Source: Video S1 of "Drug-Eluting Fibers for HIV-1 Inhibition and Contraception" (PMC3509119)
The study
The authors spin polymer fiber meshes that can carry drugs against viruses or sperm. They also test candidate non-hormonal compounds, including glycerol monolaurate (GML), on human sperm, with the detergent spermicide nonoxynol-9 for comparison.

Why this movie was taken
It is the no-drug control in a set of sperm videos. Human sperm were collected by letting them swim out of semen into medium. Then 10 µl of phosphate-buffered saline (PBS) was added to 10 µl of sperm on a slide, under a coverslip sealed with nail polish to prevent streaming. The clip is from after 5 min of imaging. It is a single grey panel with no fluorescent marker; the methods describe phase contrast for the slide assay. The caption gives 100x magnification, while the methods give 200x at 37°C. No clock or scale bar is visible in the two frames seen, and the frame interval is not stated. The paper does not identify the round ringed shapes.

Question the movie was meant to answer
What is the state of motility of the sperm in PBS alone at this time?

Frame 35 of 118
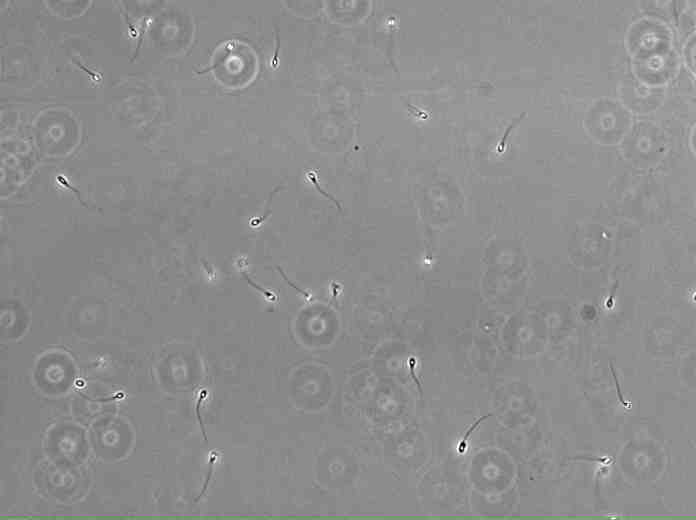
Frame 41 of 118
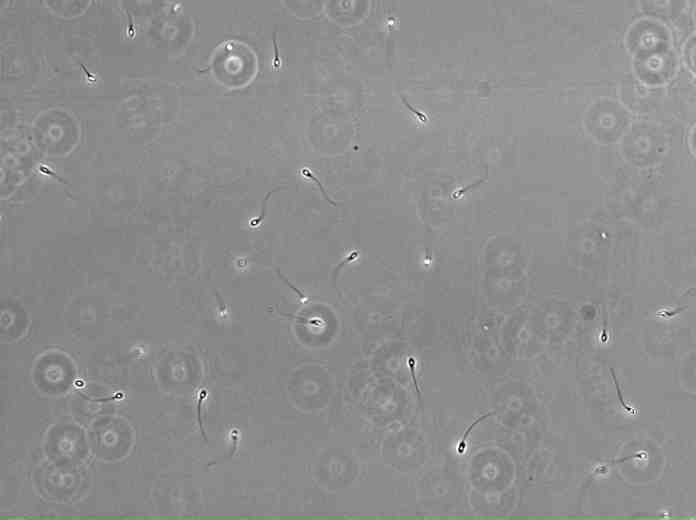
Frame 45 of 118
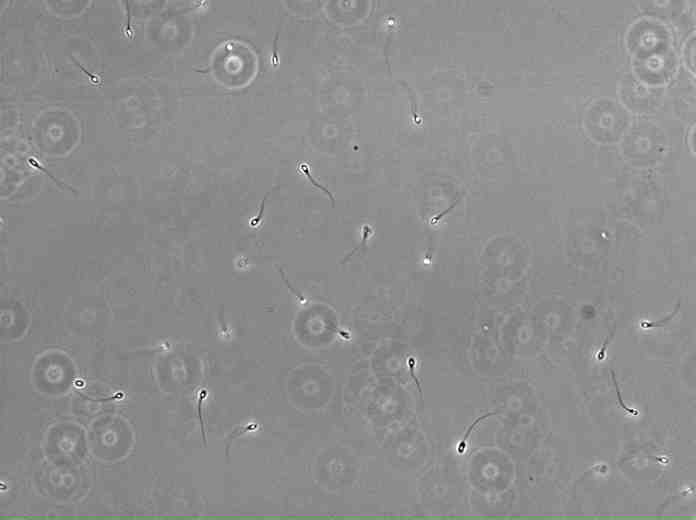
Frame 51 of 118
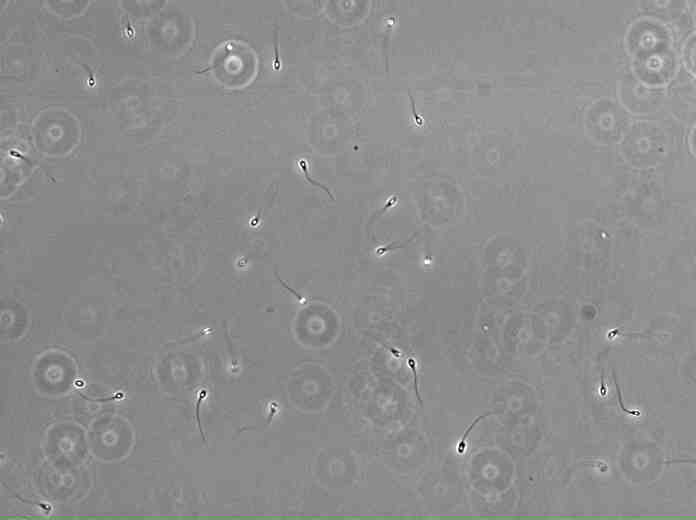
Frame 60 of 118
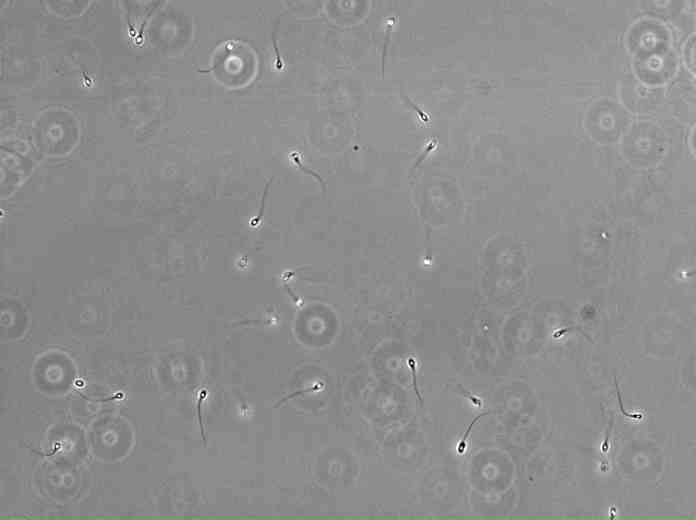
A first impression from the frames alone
The longest in-focus tracks are single cells on broad arcs that all bend clockwise as displayed. Seen in frames: linked across the sheets, events the notes describe separately become four long tracks. Head positions suggest each turns clockwise on the display, by very roughly 60 to 125 degrees in total. The deep-hook cell at lower left also veers clockwise. Straight swimming with random turns would not favour one direction. Established: a flagellar beat with a chiral or asymmetric component near a wall gives curved paths with one handedness. Inference: these cells may share a wall-linked turning bias. The rule is not universal: the swimmer descending at the right edge (17-71) bends gently the other way, and the one descending from the top near frames 76-118 turns the other way around frames 94-98. The sample is small and the tracks were read by eye.

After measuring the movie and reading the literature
Sperm swim arcs, but no proven turning preference
In one drug-free movie four long sharply focused sperm tracks all curve clockwise, but across all 19 swimmers measured 12 curve clockwise and 7 counterclockwise, so no shared turning preference is shown.

Question: in sperm left in buffer alone, do swimmers share one turning direction?

The test that the claim needs came out without support. Of 19 swimmers measured in one movie, 12 curve clockwise on the display and 7 counterclockwise (p=0.36), with mean curvature indistinguishable from zero. Among the 13 sharply focused cells the count is 9 to 4 (p=0.27). Removing the four tracks that prompted the idea leaves 5 of 9. The decisive experiment, focusing on each glass face in turn, cannot be run on this file, and the other movies hold immotile sperm.

What is seen: the arcs themselves are real. Each of the four named paths is one cell, checked on time-coloured projections, and each bends clockwise by 45 to 109 degrees between its first and last quarters. The turning is steady, with nearly every eight-frame window going the same way. Among the first 15 fast tracks, cells differ strongly in mean turning and consecutive windows share sign in 51 of 64 cases. Repeated frames and stage drift do not explain this. All five in-focus paths of at least 450 pixels are clockwise (p=0.06), but one turns only 9 degrees and changes direction midway. The in-focus total-turn test is borderline (p=0.055), so a modest bias is not excluded.

What is untested: the cause. Beat shape, depth below the coverslip, which wall each cell follows and the mirror orientation of the image are all unknown, so displayed clockwise cannot be turned into true handedness.

A tempting extension is that the two glass faces give opposite arcs. The two strongest turners among bright-headed, out-of-plane cells go counterclockwise, and a permutation test gives p=0.036. But this was noticed after the fact. The rank test gives p=0.18, signs do not separate by focus (p=0.62), curvature does not follow head darkness (p=0.39), and the contrast vanishes without late-added cells (p=0.85).

The source paper's text, Fig. 5 and Fig. S1 show only motility percentages for sperm, or fibre sizes. The nearest known result measured more than 1200 human sperm without flow and found a broad spread of curvature with a very small mean (PMC4031982). Nineteen cells cannot resolve a mean that small. Beat asymmetry as a cause of curved paths is also published (PMC5680276; PMC8387022 in bull).

Conclusion: in this movie several sperm hold long, steady arcs of either sign. A shared or wall-linked turning bias is neither shown nor excluded, and nothing established here is new.

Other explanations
1. Wall-set handedness, opposite at the two glass faces (about 15%). For: mean curvature differs by 29 deg/100 px between in-focus and bright-headed cells, permutation p=0.036; human sperm roll the same way at upper and lower surfaces (PMC8249298), so image handedness could reverse between walls (inference). Against: the contrast is post hoc; rank test p=0.18; sign-by-focus Fisher p=0.62; curvature does not follow head darkness (rho -0.21, p=0.39); without cells S6, K, L and S1 the rank test gives p=0.85. Untested: focal depth, which wall, mirror orientation of the image. Imaging at both walls cannot be run on this file.
2. Flow, drift or splicing (about 3%). Against: the field is stable, opposite turns occur at neighbouring places, repeated frames cannot set a turn direction.
3. Wrong links between cells (about 2% for the four named). Against: unbroken ribbons in time-coloured projections.
4. Collisions or debris (about 5%). Against: turning spreads over the whole track. It may add to K, which passes a stuck cell.

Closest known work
Nearest: PMC4031982 (opened, passages). Human sperm trajectories at zero shear, more than 1200 cells: broad curvature distribution, small positive mean at low viscosity, negative mean at high viscosity. Same quantity, far larger sample. What is left as new here: nothing established; only an untested hint of opposite signs in two optical planes.
PMC8249298 (opened, passages): human sperm all roll one way at both surfaces; averaged paths almost straight; beat asymmetry gives circles.
PMC8387022 (opened, passages): bull sperm; non-rolling asymmetric beat gives circles, rare rolls flip CW to CCW.
PMC6023239 (opened, passages): mouse path chirality clockwise; none of 20 human sperm made circular paths and their chirality was not assigned.
PMC5680276 (opened, passages): tethered human sperm; beat harmonics set rotation, and in simulations path curvature.
PMC10729817 (opened, passages): human head rotation direction conserved away from walls.
PMC4667638: search listing only, slither swimming near surfaces.

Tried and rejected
First tracker broke at frames 34, 58 and 83 because repeated frames are followed by double steps; relinked on true frame numbers. Merging missed cells crossing stuck sperm and faint bright heads; found with time-coloured projections. Seeded tracking failed for K, lost S1 early and stopped S2 before the end, so these used hand waypoints snapped to detections. Curvature per cell against the sign distribution: no bias shown. Curvature against head darkness: none over all cells (rho -0.21, p=0.39) or within focus (rho 0.29, p=0.33). Path length against curvature size: none (rho -0.26, p=0.28). Slow cells s4 and s5 were excluded from the final test; adding them to the first ten fast in-focus cells gave 6 of 12 CW. The first field (frames 4-13) was viewed but is too short for curvature. Very short edge tracks were not scored, apart from S6 (84 px).

